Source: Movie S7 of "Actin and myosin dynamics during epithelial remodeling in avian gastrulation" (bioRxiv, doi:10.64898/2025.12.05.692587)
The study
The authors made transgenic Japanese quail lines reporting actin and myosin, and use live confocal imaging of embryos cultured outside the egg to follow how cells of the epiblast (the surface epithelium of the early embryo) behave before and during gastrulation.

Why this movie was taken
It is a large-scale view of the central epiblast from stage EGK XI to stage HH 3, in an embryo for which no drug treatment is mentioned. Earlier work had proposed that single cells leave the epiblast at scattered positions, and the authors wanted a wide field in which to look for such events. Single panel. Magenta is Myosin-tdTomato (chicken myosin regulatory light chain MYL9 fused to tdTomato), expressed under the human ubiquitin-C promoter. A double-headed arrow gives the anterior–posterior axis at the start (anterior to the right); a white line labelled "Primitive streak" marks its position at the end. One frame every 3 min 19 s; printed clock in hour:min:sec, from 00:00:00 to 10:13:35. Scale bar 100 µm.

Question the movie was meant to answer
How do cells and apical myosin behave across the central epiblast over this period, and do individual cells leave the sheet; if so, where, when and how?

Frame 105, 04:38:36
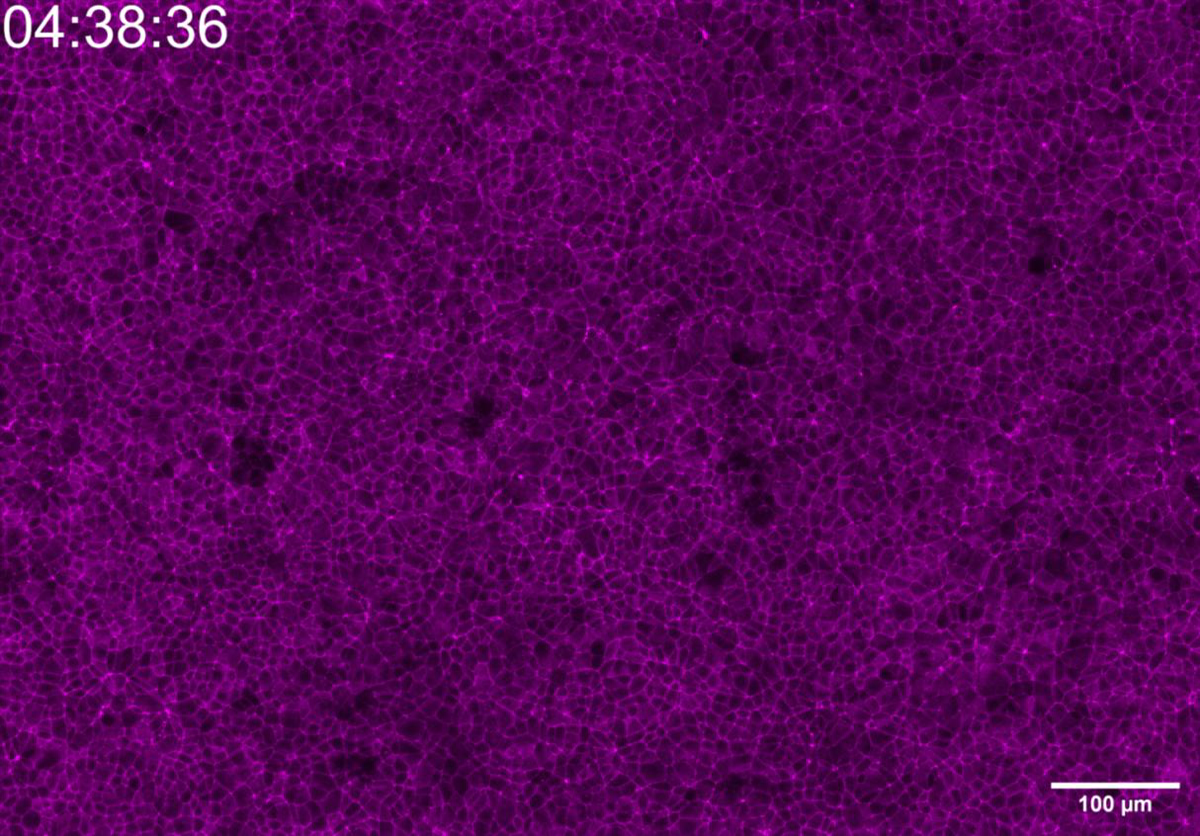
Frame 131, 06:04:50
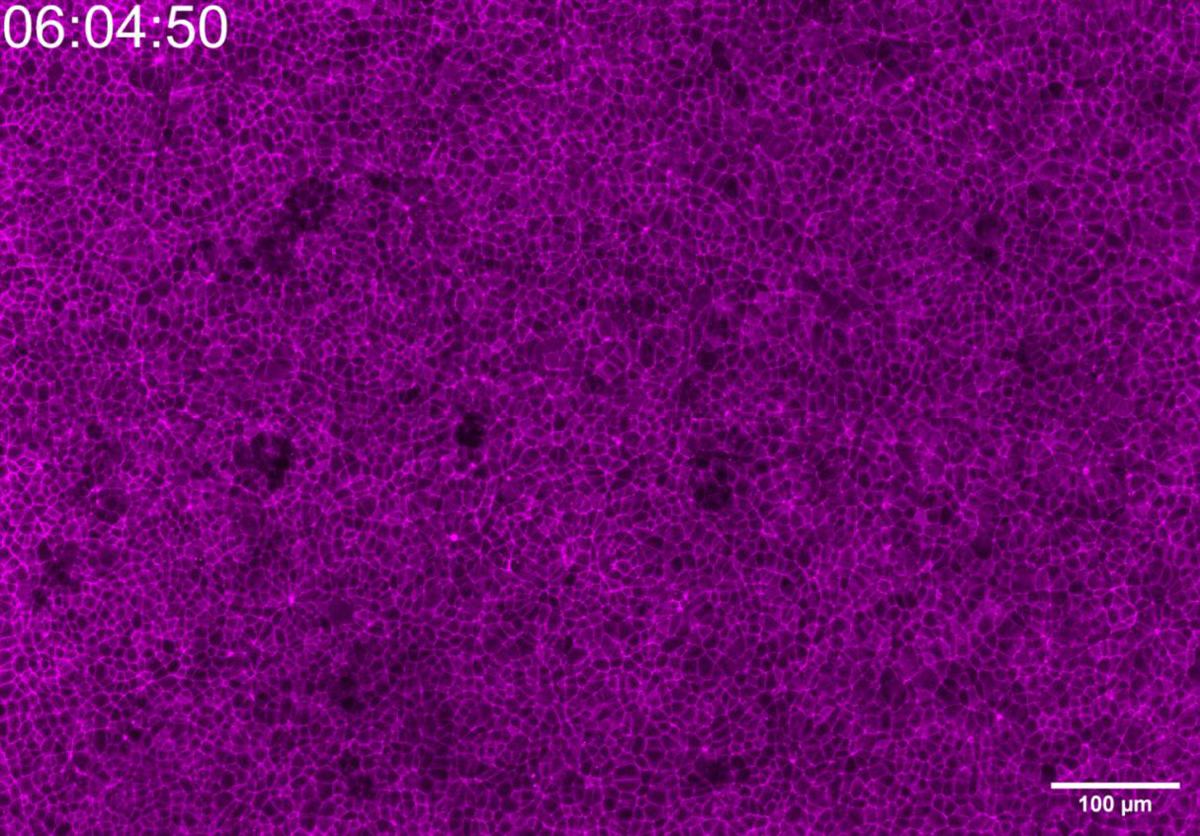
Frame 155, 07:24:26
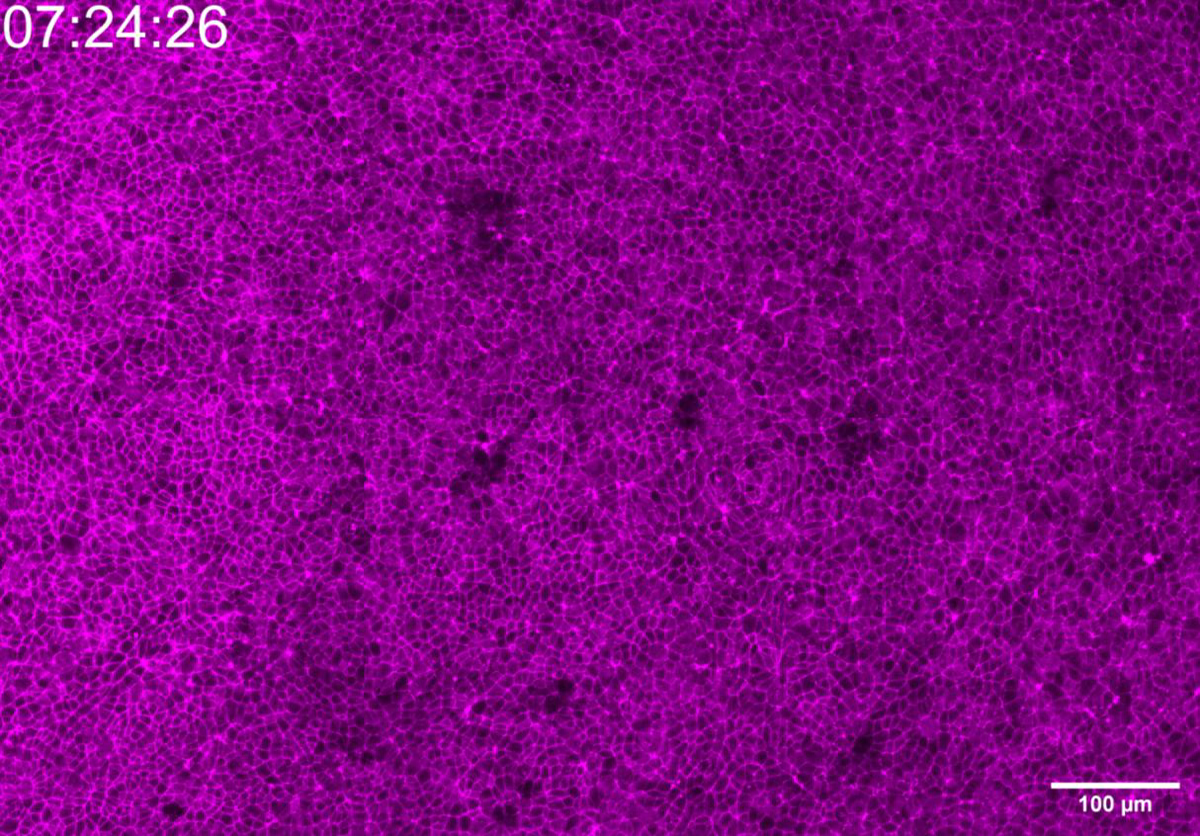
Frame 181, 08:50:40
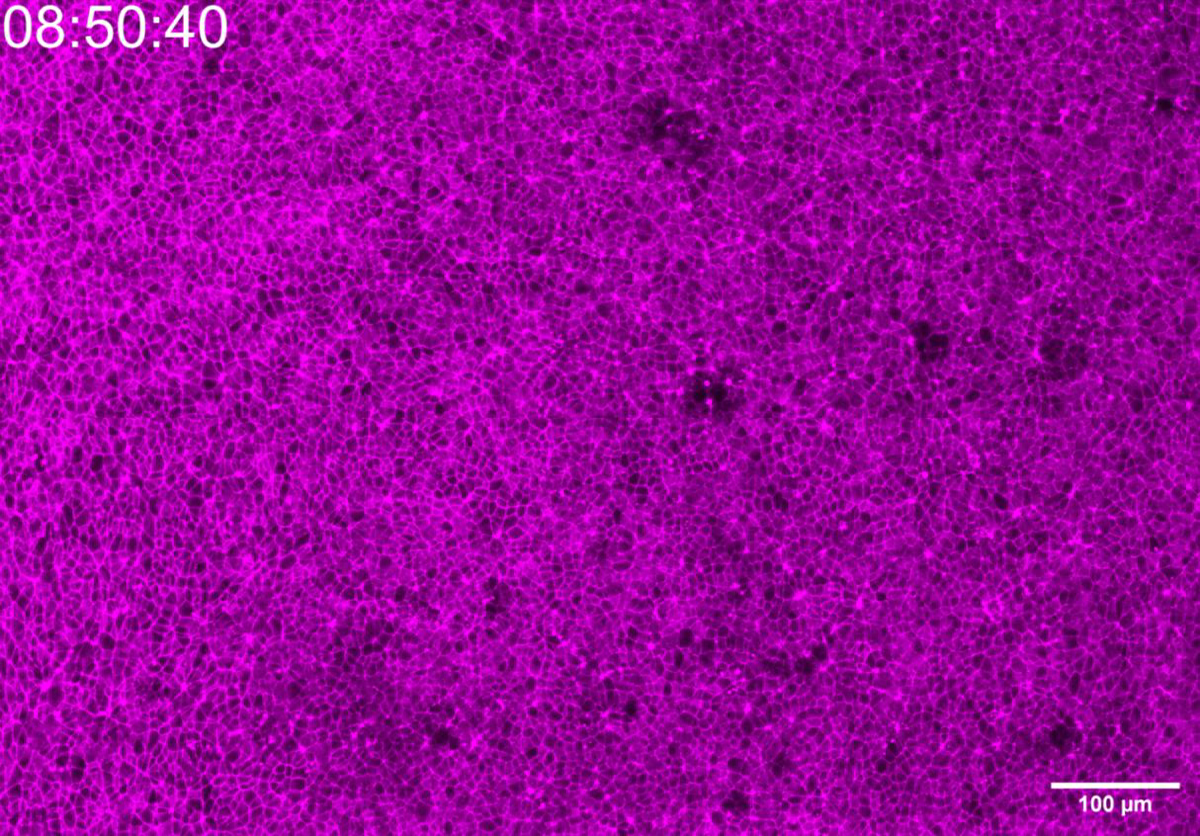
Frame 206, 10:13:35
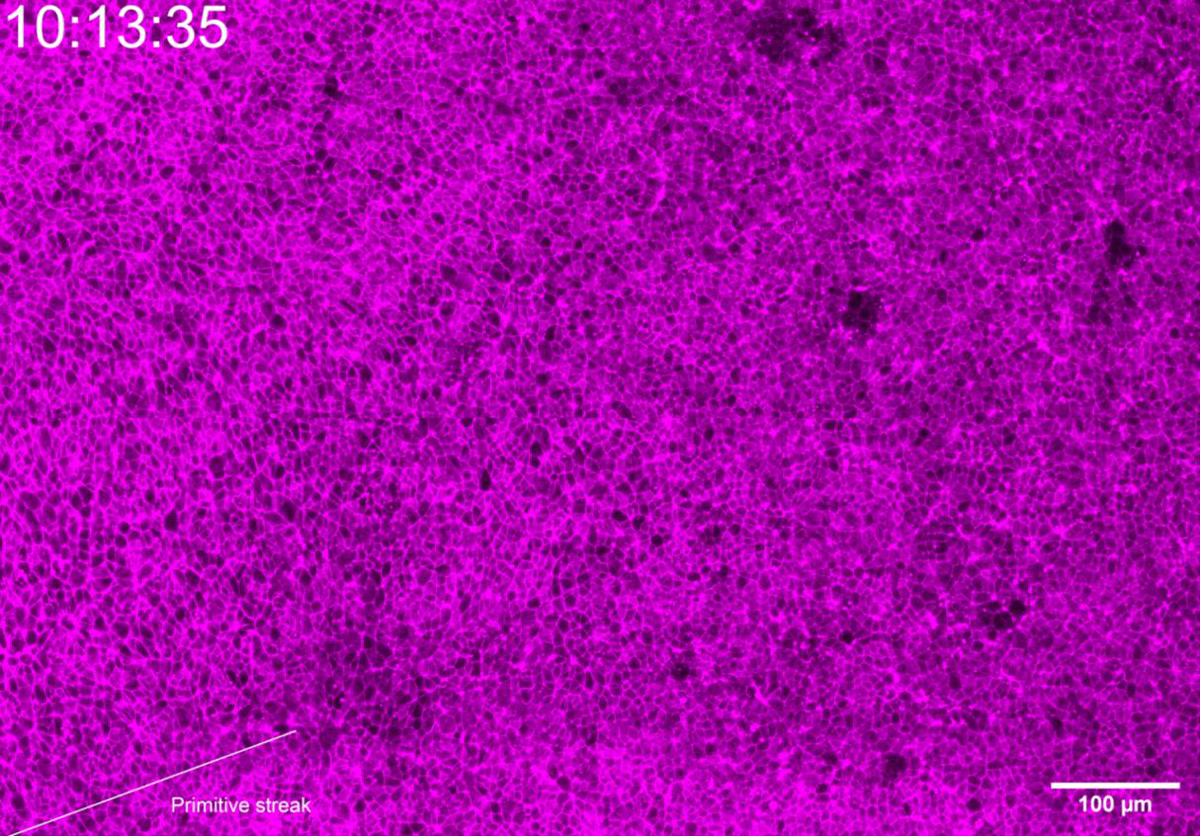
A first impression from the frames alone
The posterior apical mosaic coarsens although the tissue does not obviously gain area. Seen: posterior apices are small and fairly uniform at about 07:00-07:40. By about 09:30-10:13 the mosaic contains many larger, dark apices mixed with small apices and thick bright junctions. Over the last interval the tissue measured in the notes narrows by about a quarter and lengthens by about as much, so its area changes little. Inference: if mean apex size really rises at nearly constant area, the number of apices must fall, which would be indirect evidence for cell loss too fast or dispersed to see individually. Alternatives are new coarse tissue entering from behind, or tiny apices hidden by thick junction signal, so that only the size spread increased.

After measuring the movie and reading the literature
Late coarser cell pattern: stretch, cell loss unproven
Late in this one movie the cell tops at the rear of the quail embryo's surface sheet measure about 14-16% larger, partly because the sheet gains area and the image gets softer; a small drop in the number of cell tops is possible but cannot be separated from missed detections.

The first reader saw the posterior mosaic coarsen and reasoned that, if tissue area is constant, apices must be vanishing. The deciding test, counting divisions and exits in followed tissue, could not be done at this resolution, so the cause stays open.

What is seen, in one embryo: mean apical area in the posterior window rises from about 94 um2 at frame 145 to 109 at 206, in all four segmentation settings. The rise starts earlier than claimed; about half falls within 176-206. Sizes do not become more mixed: relative spread falls slightly.

The window is not the same tissue. Cells stream anteriorly at 7-10 px per frame, and most material at the posterior edge at the end was off-field at frame 176. Followed patches gained 11% in area over 150-204, and 2% over 176-204, with clear convergence-extension of 1.22 by 0.86.

Detected apices in followed posterior tissue were 0.98, 0.96 and 0.93 of the start, depending on setting, falling in 12, 14 and 14 of 20 patches. In the claimed window they were 0.99, 0.96 and 0.96, falling in 12, 17 and 15 of 23. Anterior patches gave 1.02 (7-9 of 20 falling). Larger posterior patches were flat, +6 to -1%.

Is that fall real? Late frames are softer, and patch counts follow patch sharpness (r 0.53-0.83). Thickening junctions by one pixel raises mean area 11%. But when I stretched and blurred an early frame to match the late one, without removing any cell, the detector should have found 1.00-1.04; the observed counts are 2-10% lower. In the claimed window the gap is zero to about 4%. This goes against a pure stretch-and-softness account, and leaves either a small net loss or apices hidden by thick bright junctions. I favour the latter with dilation, at about 55%.

Cells may be leaving even at constant number. With the ~6 h chick cycle quoted in PMC7511600, flat counts would need about 20-25 exits per mm2 per minute. The source paper plots caspase-dependent extrusions at about 5-35, in other embryos and the anterior epiblast. That would be enough in order of magnitude, but neither rate was measured here.

The nearest paper, PMC7511600, already states that division offsets ingression at roughly constant epiblast size; PMC4029171 shows scattered ingression directly. The source paper reports division and extrusion in these movies but, in what I opened, no population apex size or count. No opened movie covers the same scale and period.

Verdict: modest real coarsening, in changing and dilating tissue; cell loss neither shown nor excluded. Low interest.

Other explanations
1) Small true net fall in apex number (reader's inference), about 30%. FOR: 2-10% shortfall against the matched control; 2 of 3 settings at p about 0.05 or below; posterior below anterior. AGAINST: no fall at the finest setting (12 of 20, p=0.28); large patches flat in the claimed window; depends on detector setting.
2) Imported coarse tissue, about 10% as main cause. FOR: the fixed window is almost entirely replaced over 150-206. AGAINST: at 206 imported tissue averages 109.1 um2 versus 105.8 at x 400-800, and followed tissue also coarsens.
3) More mitotic rounding, about 5%. FOR: one dark apex enlarges, rounds, pales and is replaced by smaller profiles (frames 184-198). AGAINST: the 12 filmstrips were mostly ambiguous; no division rate measured.
Loss needed to offset division is a separate question: a ~6 h chick cycle (PMC7511600) would require about 20-25 exits/mm2/min (my arithmetic), similar to extrusions plotted in Supp Fig 4C (about 5-35, median about 18) in other embryos, anterior region.

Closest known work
Nearest: PMC7511600 (passages opened), a review: chick epiblast stays roughly constant in size because widespread divisions (~6 h cycle) offset ingression, and isotropic strain combines division, ingression and change in cell area. Same balance; what is left here is only an apex count in followed quail tissue, with an unresolved 0-10% shortfall. PMC4029171 (passages opened): scattered single-cell ingression before and near the streak in chick, seen directly. PMC7033729 (passages opened): junction tension at streak onset; no apical-size time course in what I read. PMC10171865 (abstract only): mouse streak apical constriction.

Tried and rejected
My earlier claim that stretch plus softening fully account for the rise: withdrawn after the combined control. Blur-only control overcorrects, because dilation itself lowers the sharpness index. Manual counts from crops: late frames too soft. Fate filmstrips: tracking drift and softness. Pre-150 co-moving count: area fell about 20% (101->150), count +5%, but contrast was rising; frames 176 on invalid because the patch leaves the field. Frame-79 sizes: under-segmented at low signal.

